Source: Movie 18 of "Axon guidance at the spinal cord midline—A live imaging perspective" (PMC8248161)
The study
The authors culture intact spinal cords from chicken embryos and film commissural axons, and the floor-plate cells at the ventral midline that are their intermediate target.

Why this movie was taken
Little was known about the shape and behaviour of floor-plate cells while axons cross. Embryos were electroporated in ovo at stage HH17-18 with Hoxa1::EGFP-F, a membrane-bound EGFP expressed in floor-plate cells; cords were normally dissected about a day later (HH22) and cultured ventral side down. No gene is knocked down. This movie shows lateral floor-plate cells, with attention to their basal feet. The EGFP signal appears dark on a light background. The first frame is labelled with the rostro-caudal axis (r, c) and the last with the dorso-ventral axis (d, v), so the view changes during the movie. Black arrows were added by the authors. Printed clock: 0 min in the first frame, 170 min in the last; it may restart when the view changes (not certain). High-magnification stacks were taken every 5-15 min; the exact interval here is not stated. Scale bar 10 µm.

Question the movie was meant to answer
What shape do the basal feet of lateral floor-plate cells have, and does it change over time?

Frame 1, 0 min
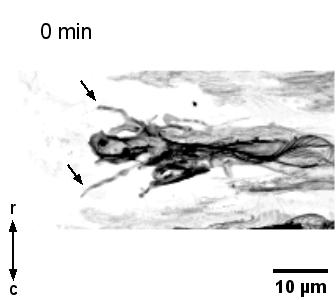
Floor-plate cells are glia-like epithelial cells at the ventral midline of the spinal cord, each spanning from an apical surface at the central canal to a basal process on the basal lamina. From other work, they present commissural axons with secreted and contact cues, including Shh, Slits, NrCAM and netrin-1, that guide entry, crossing and exit; in mouse, floor-plate netrin-1 seems to matter for crossing more than for the long approach (PMC6739980). Axons travel between the cell bodies and the basal lamina, touching these basal processes (PMC7775108). This movie asks what shape lateral feet have and whether it changes during normal crossing.

Here the lateral cells already have elaborate basal ends. Membrane EGFP outlines a bundle of elongated processes running across the rostro-caudal axis and ending in an irregular, branched foot region, with a blunt, rounded tip and looped membrane edges enclosing paler spaces. Two thin extensions, roughly 8-12 µm long and marked by the arrows, splay rostrally and caudally beyond the main bundle. They resemble filopodia, and might sample matrix, neighbouring cells or passing axons, but the axons are unlabelled and contact cannot be seen. Labelling is mosaic and the processes overlap, so I cannot assign each extension to one cell. Whether they are stable or dynamic needs later frames.

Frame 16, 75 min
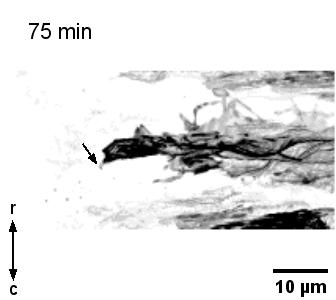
The lateral floor-plate cells rebuild their basal feet within minutes while the shafts behind keep their course, so the mobile membrane sits on a comparatively stable, anchored cell. The main foot first pushed its tip forward by about 2 µm, reaching furthest at 20 min, then drew back about 4 µm by 75 min as it changed from rounded and looped to tapered, then to a compact wedge with one tiny spike. Forward-pointing spikes at the tip at 30-35 min were brief.

The two first extensions proved transient. On the rostral side, thin protrusions lengthened by 25 min, had largely withdrawn by 40 min and reappeared by 45-50 min, some rising from broad, faint membrane webs. On the caudal side, the original long process met a second one, from the caudal lobe, at 10 min and was gone by 25 min; the second lasted longer, then shortened to a remnant by 75 min. From 55 min branched strands also rose from the shaft's rostral flank toward labelled tissue there, perhaps a neighbour.

Turnover within 10-15 min fits actin-driven filopodia and lamellipodia, though actin is not labelled. The feet may be probing, making brief contacts with crossing axons, or adjusting their grip on the basal matrix; neither partner is visible.

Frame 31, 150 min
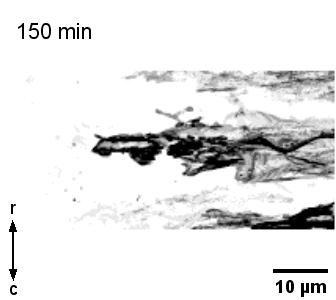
The lateral floor-plate foot advances and withdraws as a whole while its protrusions come and go. Its tip was drawn back furthest at 85 min, wavered, then moved about 4 µm forward by 135 min before settling back slightly by 150 min; the more distant shaft did not slide with it, so the foot itself moved.

The tip spike was gone by 90 min. A much longer, filopodium-like thread ran along the rostral side past the foot at 100 min and had retracted to a short remnant by 110 min. Another spike, over 5 µm long, projected straight ahead at 120-125 min and was lost by 130 min; at 135 min a fine thread again ran along the rostral side. By 150 min a forked protrusion with knobbed ends had appeared rostrally. The foot reopened from a wedge into a looped outline, then an elongated frame around a paler interior.

The shaft's flanks were active too. Strands reached toward rostral labelled tissue until about 85 min, a possible brief contact with a neighbour, and faint sheets changed outline. Their ribs may be ruffles, but sloping membrane cut into optical sections would look the same. The kinked process persists, suggesting a stable, probably cytoskeleton-supported shaft. Whether axons trigger this activity remains unknown.

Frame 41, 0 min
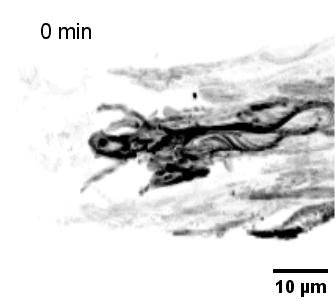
By the end of the recording, the lateral floor-plate foot is still remodelling and has drawn in again. Its forked rostral protrusion kept changing branches at 155-160 min and had gone by 165 min, while the open, looped foot condensed into a compact bar whose tip retracted about 2.6 µm. The same foot withdrew and re-advanced earlier in the recording, so this looks like one phase of a repeated in-and-out movement, perhaps from alternating grip and pull on the matrix, rather than a final collapse.

The clock then restarts, and the starting foot reappears with its original two long extensions. Its apparent reshaping afterwards comes from tilting the volume about the medio-lateral axis, and is not cell movement. The tilt separates a thick, curving shaft from looped membranes and a caudal lobe, so the basal end occupies several depths. The lobe may belong to a second cell or be another branch of the same one. Evenly spaced contours within this single time point make optical sectioning of sloping membrane the likely source of the ribs.

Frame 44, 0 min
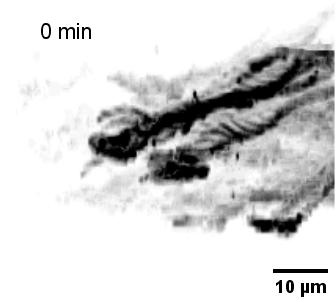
The lateral floor-plate cells have not changed here: the clock stays at 0 min and the same starting volume keeps turning toward a side view, so only their three-dimensional arrangement is new. The main shaft now climbs steadily away from the foot, probably from the basal surface toward the apical side. Its earlier kink largely straightens, so that bend was partly a matter of viewing angle. The two long extensions foreshorten while staying close to the foot's level, which suggests they spread mainly rostro-caudally within the basal zone, where axons could cross.

The caudal lobe also stays near that level and separates from the main shaft, and a ribbed process running parallel to the shaft descends toward it. This could be a second cell's foot, but in chick a single floor-plate cell can divide its basal process into several pillars, typically with several basal anchors (PMC7775108), so two branches of one cell remain possible until their upper ends are seen. The ribs stay regularly stacked along this slope, which again favours optical sectioning over ruffles; the thicker shaft is probably axial blur.

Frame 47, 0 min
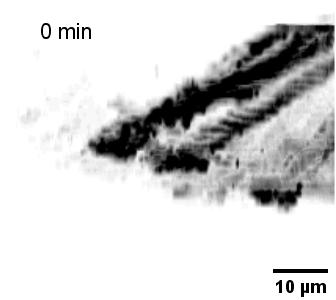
The lateral floor-plate cells have not moved: this is still the 0 min volume, now turned closer to side-on. The view makes their architecture clearer, with slender shafts slanting together from the basal feet toward what is probably the apical side. This parallel obliquity fits lateral cells that lean, with feet displaced from their apical ends, probably away from the midline. The upper ends are cut off by the volume's edge, so their apical attachment is not seen.

The two long extensions and the looped membranes collapse almost into the outline of the main foot, leaving a compact wedge. This supports the idea that they spread mainly rostro-caudally in a shallow basal layer. The foot, the caudal lobe and a more distant labelled patch also draw closer in level, so they may all be feet in that layer. The ribbed process now runs down almost to the lobe, so the lobe probably has a shaft of its own, although a clear join is still missing and the shaft could be a branch of the same cell.

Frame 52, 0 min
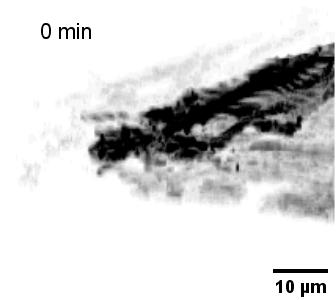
The lateral floor-plate cells are still frozen at 0 min; the volume turns through a true side view and then beyond it, so nothing here is cell movement. Near the edge-on view, the main foot, the caudal lobe and the distant patch line up in a thin, gently sloping band, while the shafts rise away together. That is the best evidence so far that all three are feet in one shallow basal layer.

A faint ribbed process slants down to the distant patch, much as the stronger one does to the lobe, so the patch is probably a further foot with the same lean. The lobe's own process narrows into a curved strand that appears to meet it, which favours a separate basal process, whether a neighbouring cell's or a branch of the same cell, although overlap in projection could mimic a join. Past edge-on, the distant patch slides across the shafts, so its blunt end there is not a side branch. Thin extensions reappear on both sides of the main foot, as expected if they spread flat along the rostro-caudal axis.

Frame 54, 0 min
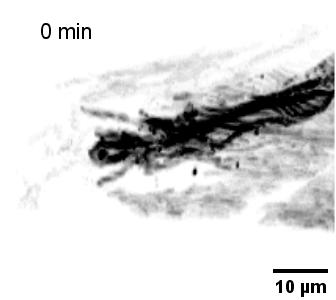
The lateral floor-plate cells are still fixed at 0 min; the volume has passed side-on and is turning on toward a face-on view from the opposite side, so the spreading of the foot is not growth and rostral and caudal have changed places. The two original extensions swing out to either side of the foot, about 7 µm long rostrally and 10 µm caudally. The tip opens into loops of membrane around pale spaces. The foot is therefore shallow in depth but broad along the rostro-caudal axis, a shape that could offer crossing axons more surface, though none are labelled.

Behind it, the distant caudal patch, which stood apart with a blunt end in the earlier tilt, crosses the shafts and merges with their outline. It lies at a different depth and does not branch from them, so where processes overlap in these views a join cannot be read from a single angle. Fainter processes on both flanks run roughly parallel to the main shaft, suggesting that neighbouring cells share its orientation.

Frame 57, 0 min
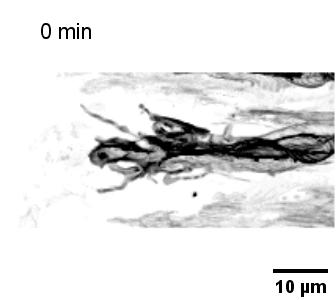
The lateral floor-plate cells remain fixed at 0 min; the volume completes a half-turn and is face-on from the opposite side, so this spreading is only geometry and the view is the starting one in mirror image. The caudal lobe, with its looped membrane and short knobbed protrusion, comes clear of the main foot again after overlapping the shaft in the tilted views. It is the lobe seen at the start, not a further subdivision of the foot, and whether it belongs to the same cell is unclear.

Further from the foot, the strongly labelled process with a rounded swelling that pulls away from the main shaft is the distant caudal patch with its own process. It had crossed the shaft in projection, so part of the shaft's apparent thickness was this process, not axial blur alone. The shaft itself becomes a nearly straight bundle of membrane outlines that cross and enclose paler interiors, probably overlapping processes or swellings of one process. Its ribs crowd into nested contours near the outer edge, as expected for optically sectioned, sloping membrane.

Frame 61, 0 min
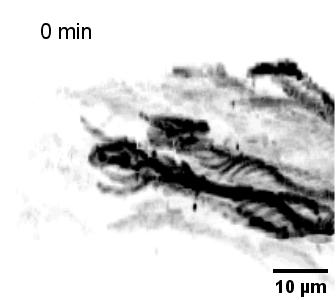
The lateral floor-plate cells are still held at 0 min. The volume keeps turning in the same sense past the reversed face-on view, so their apparent spreading and bending are not movement. The feet keep nearly the same level while the shafts swing away from them, as expected for shafts that slope away from a shallow basal layer. This is the mirror image of an orientation already passed, so it repeats the earlier depth evidence and adds no independent support.

The tilt resolves much of the face-on bundle into processes at different depths. A ribbed process separates on the caudal side of the main shaft and runs toward the caudal lobe, so the lobe probably has its own shaft, although continuity through the faint region between them is unproven. A second ribbed profile emerges on the rostral side. Between them, the main shaft forks around a pale space, which could be a swollen cell part outlined by membrane EGFP or a gap between two processes.

A nearby speck stretches into a streak as the view tilts, so axial blur also thickens the shaft and condenses the foot's loops.

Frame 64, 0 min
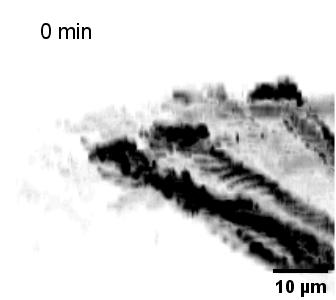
The lateral floor-plate cells have not moved: this is still the 0 min volume, tilting further toward side-on, so the steepening shafts are geometry. The main foot, the caudal lobe and the distant caudal patch flatten into short, dense bars in a gently sloping band, and the two long extensions foreshorten to stubs beside the main foot. The view mirrors the earlier approach to side-on, so it restates, rather than independently confirms, that the feet spread broadly along the rostro-caudal axis within a shallow basal layer.

Three processes slope away roughly in parallel. The ribbed one rises almost to the caudal lobe, and a fainter one leads toward the distant patch, though neither join is conclusive. The shared slant suggests that neighbouring basal processes lean together.

The pale space in the forked main shaft largely closes as its arms come to overlap. They probably lie at different depths, but this cannot separate two processes from one swollen cell, especially with axial blur thickening both.

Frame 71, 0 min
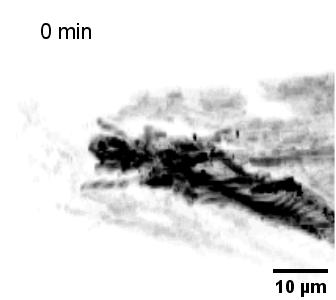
The lateral floor-plate cells are still fixed at 0 min; the volume turns through edge-on and past it, so the crossing and merging of processes is not cell movement. At edge-on, the main foot, the caudal lobe and the distant patch again fall into one thin band while their shafts slope away together. This is the earlier edge-on projection upside down, consistent with a shared shallow basal layer but not a second test of it. Past edge-on, the foot reopens into loops and the thin extensions reappear on either side, roughly 6 µm rostrally and 9 µm caudally in projection, so at this time point they spread mainly flat.

The distant patch sweeps across the shafts with a ribbed process apparently trailing from it, which favours a separate foot with its own process, although overlap now hides the join. The caudal lobe's process also converges with the main shaft and encloses a new pale window. Separate processes can therefore mimic a membrane-bounded swelling, so the earlier pale space in the forked shaft could equally be a gap.

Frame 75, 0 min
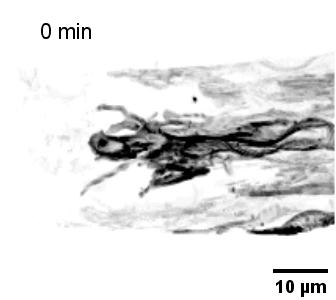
The lateral floor-plate cells are unchanged, still at 0 min; the volume completes its full turn and is nearly face-on again, so the opening of the foot is geometry. Its two extensions again splay to either side, the caudal one about 10 µm long, and its tip resolves into a membrane loop around a pale centre, matching the starting view.

The distant patch slides clear of the main shaft on the caudal side and now appears continuous with a swollen, membrane-outlined process. This is the best evidence yet for a separate, probably third cell, but the patch lies at the caudal edge of the volume and may be cropped, so calling it a complete foot was premature. The caudal lobe separates with its knobbed protrusion. A faint process lines up with it but stops several µm short, so that join remains unproven.

The earlier window between converging processes closes, supporting a projection gap. The shaft's fan of ribs collapses into smooth, crossing outlines, which again favours optical sectioning over ruffles.

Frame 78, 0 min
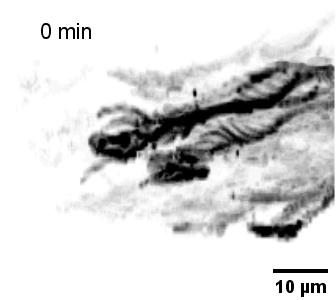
The lateral floor-plate cells are still fixed at 0 min; a second turn of the volume has begun and repeats a tilt already passed, so the arrangement is seen again rather than tested anew. The main foot and adjacent caudal lobe barely shift while their shafts swing away together. A pale gap opens between them, and the ribbed process peels off the main shaft and runs down to the lobe. The lobe therefore probably has a shaft of its own. That fits a neighbouring cell's foot, but also a second pillar of the same cell's basal process, and overlap could still mimic a join.

Faint ribs cross the pale window beside the main shaft, as they do the caudal process. They suggest sloping membrane linking the two arms, so a swollen part of a process becomes more likely than a simple gap; no nuclear marker can say whether it is a cell body. The lobe, its process and the distant patch all lie on the caudal side of the main foot.

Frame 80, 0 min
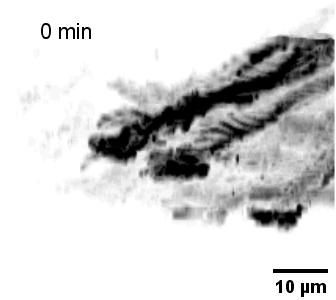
The lateral floor-plate cells are still fixed at 0 min; the same volume tilts further toward side-on, repeating an orientation from its first turn, so the steepening shafts are not movement. The main shaft and its caudal companion rise almost in parallel with a pale gap between them, while their feet flatten but stay near their earlier level. They are probably two separate basal processes sharing the same lean; whether they meet above the volume, as branches of one cell would, is not seen.

A short, blunt-ended spur separates from the underside of the main shaft, so it lies at a different depth, probably more basal. It could be a side branch or a cropped piece of another process. Faint ribs still cross the narrowing window higher up the shaft, leaving the swollen-process reading plausible but unproven.

The strand rising from the distant patch becomes fainter and less continuous near its base, so this tilt does not strengthen that join.

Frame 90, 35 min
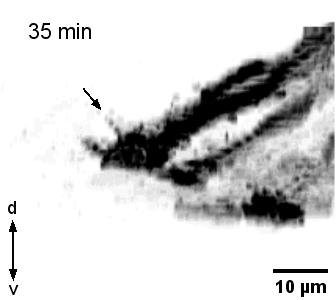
With time running again, the lateral floor-plate cells extend and withdraw protrusions dorsally, from the shaft as well as the basal foot, into the depth where axons could cross. The printed axis confirms that the shafts rise dorsally from ventral feet. This is the same 0-35 min period as in the face-on view, and the foot tip again moves forward by about 2 µm to 20 min, then back. At 10 min two thin protrusions, roughly 5-10 µm long, stand on the main shaft's dorsal side. By 20-25 min only a blunt peak remains there, and by 35 min it has largely gone. The foot keeps at least one thin dorsal protrusion, about 5 µm long at 35 min. The upturned hook at its tip is probably the forward and caudal spike seen face-on, which also points up.

The lobe's ribbed process narrows to a strand continuous with it, so the lobe is a foot with its own shaft, either a neighbour's or a second pillar of the same cell. A thin strand spanning the gap between the two at 10-25 min is gone by 35 min, perhaps a brief contact. The distant patch broadens, but it lies at the cropped caudal edge, where labelled membrane may simply enter the volume.

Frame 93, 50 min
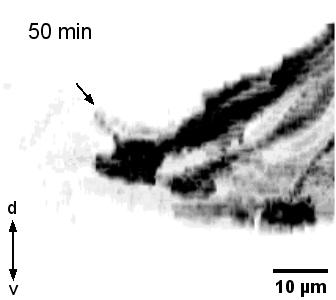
The lateral floor-plate foot withdraws and rapidly regrows or replaces a dorsal filopodium-like protrusion, showing how quickly it can sample the tissue above it. The protrusion is only a short remnant at 40 min and stretches 10-11 µm as a faint thread at 45 min, so growth averages about 1.5 µm/min, which fits actin assembly. By 50 min it is a thicker, curved stub of roughly 6 µm in this view. That shortening may be partly perspective, because face-on at 50 min a protrusion about 8 µm long leaves the same part of the foot rostrally. It is probably one filopodium reaching rostrally and dorsally at once. Crossing axons might be met this way, but no contact is visible.

The shaft takes part too: short dorsal spikes at 40 min give way to a broad-based one at 45 min, lost by 50 min. Ventrally, faint ribbed membrane spreads into the gap toward the caudal process, perhaps a sheet, though overlap could mimic contact. The foot's upturned hook becomes a blunt prong.

A thin strand now descends to the distant patch, strengthening the view that it is a foot with its own process.

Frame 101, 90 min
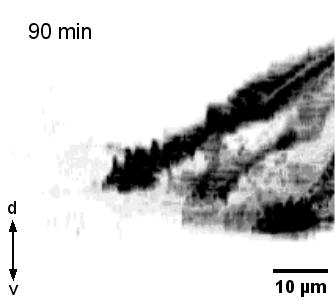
The main lateral floor-plate foot draws its whole tip back while replacing one long dorsal protrusion with a succession of shorter ones, so exploration continues with a shrinking reach. The tip withdraws about 2 µm between 50 and 85 min, completing a retreat of some 5 µm since 20 min, and then begins to advance again. The filopodium-like thread persists at 55 min, is down to a roughly 3 µm spike by 65 min, and is joined by a short forward one at 70 min. A spike then stands at the tip at 75-85 min. By 90 min the blocky foot, earlier set off by a narrow neck, has become a tapered end with several short dorsal teeth, probably through actin-driven redistribution of membrane. Axial blur may lengthen teeth this small.

The shaft also raises thin dorsal spikes, then a looped membrane at 75-85 min that flattens by 90 min. Fine strands cross the gap toward the caudal process at 85 min, replaced by a faint bridge at 90 min: possible contact, or overlap.

The distant foot's process thickens into a more continuous connection. Its broadening is uncertain at the cropped edge, and the whole labelled field sinks ventrally during the replay, which is probably drift or settling. Whether axons provoke the remodelling is still unknown.

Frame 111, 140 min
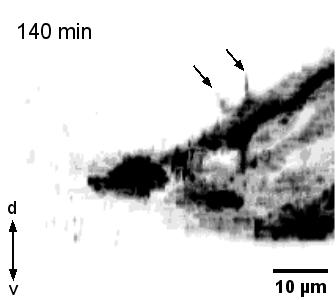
The main lateral floor-plate foot resumes long-range probing and moves forward again, its tip ending about 3 µm ahead of its 90 min position after a brief setback at 115-125 min, so the shrinking reach at 90 min was only a lull. At 100 min a faint thread runs ahead at the level of the foot's upper surface, matching the long one seen face-on. Another about 7 µm long rises dorsally at 105 min and is gone by 115 min. A further protrusion, pointing straight ahead, lengthens from a stub at 115 min to about 9 µm at 120-125 min and has mostly withdrawn by 130 min. Exploration then appears along the shaft: one thin dorsal thread at 130 min and two, each about 5 µm, at 140 min, while the foot rounds into a compact oval with a short snout. Similar actin-driven machinery probably operates along the whole basal process, where crossing axons might be met.

Ventrally, a looped outgrowth and fine strands at 105 min give way to a spur of about 5 µm by 140 min, pointing toward the caudal process without clear contact. The caudal foot flattens into a bar as its process becomes diffuse. The distant foot also looks broader, though the volume's edge cuts it.

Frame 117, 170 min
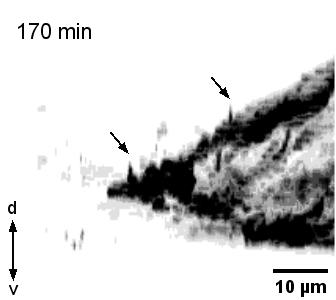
The main lateral floor-plate foot shortens its reach while staying active, pulling its tip back about 3.5 µm over 30 min. The far shaft does not shift sideways with it, so this is not tissue drift. The withdrawal is the one seen earlier from face-on, and it echoes an earlier one: the tip had drawn back about 5 µm between 20 and 85 min and pushed forward again by 135 min. At roughly 0.1 µm/min it is far slower than protrusion turnover, which suggests a slower cycle, perhaps of grip and pull, beneath the fast filopodia. Meanwhile a dense block appears on the adjoining shaft at 150 min and fuses with the foot by 155 min, turning the oval into a wedge, probably as membrane is redistributed.

Dorsal probing continues: shaft threads of about 5-6 µm at 155 and 165 min come and go, the foot is toothed at 160 min, and spikes of 3-4 µm stand on both at 170 min.

The caudal process sharpens again at 155-165 min, and by 170 min its foot abuts the main one, though contact is unproven. This lateral foot is therefore irregular and continually reshaped; how crossing axons influence this remains untested here.

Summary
Floor-plate cells form the midline tissue that commissural axons cross. In this movie, lateral cells slope from ventral basal feet up toward the dorsal side, and neighbouring processes lean roughly in parallel. The apical ends lie outside the volume. The shafts hold their course while the membrane at the foot is continually rebuilt, probably by actin.

Face-on, two thin extensions splayed from a looped foot at 0 min. They turned over within about 25 min and others replaced them. The foot also moved as a whole: its tip advanced about 2 µm by 20 min, retreated about 5 µm by 85 min, came forward about 4 µm by 135 min with a brief setback, and retreated again by 165-170 min. A long thread appeared at 100 min and had mostly retracted by 110 min, and a forked protrusion present at 150 min was gone by 165 min. Rotation of the 0 min volume then shows the feet in a shallow basal layer, broad along the rostro-caudal axis; its second half mirrors the first and adds no new evidence.

The side-view replay of the same period adds dorsal probing from foot and shaft: a thread of about 10-11 µm at 45 min, others at 105-140 min, and short spikes at 170 min. Some are probably the face-on protrusions seen from another side.

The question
The movie answers clearly that the main lateral foot is irregular and changes shape. At 0 min it is shallow, branched and looped, with extensions about 8-12 µm long that spread mainly rostro-caudally. Protrusions turn over within 5-15 min, in both rostro-caudal and dorsal directions, and the foot switches between looped, wedge and bar forms. By contrast, the medial cell in a companion movie has a foot that is thin rostro-caudally and large dorso-ventrally. The answer is only partial for lateral feet in general: one foot is well resolved, mosaic neighbours overlap, the distant foot is cropped, and axial blur limits fine shape. The adjacent caudal foot may be a neighbour's or a second pillar of the same cell, since chick floor-plate cells can have several (PMC7775108). Function is not answered here, because axons are unlabelled; another recording of the study shows floor-plate protrusions meeting a growth cone before entry.

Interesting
1. Shafts, not only feet, raise thin dorsal protrusions (side view, 10, 130-140 and 170 min). Axons might meet floor-plate membrane well above the feet. I am moderately sure, because upright spikes lie along the blurred optical axis. Test: film transverse slices with an F-actin reporter and labelled axons.

2. The foot tip moves slowly in and out by 4-5 µm, withdrawing at about 0.1 µm/min, while a protrusion can grow at about 1.5 µm/min. One end of the medial foot also withdrew and re-extended over its recording. Slow shape change may depend on matrix grip or contractility, separately from filopodial turnover. The movement is fairly certain, its cause a guess; recovery after the first retreat makes simple phototoxic decline less likely. Test: follow more feet for longer, with integrin or myosin perturbation.

3. Strands briefly span the gap to the caudal process (10-25 and 85-90 min), branched strands reach toward rostral labelled tissue (55-85 min), and two feet abut at 170 min. Neighbours may touch and coordinate spacing, or part to admit axons. Confidence is low, since overlap can mimic contact. Test: label neighbours in two colours and use split-GFP contact reporters or electron microscopy.

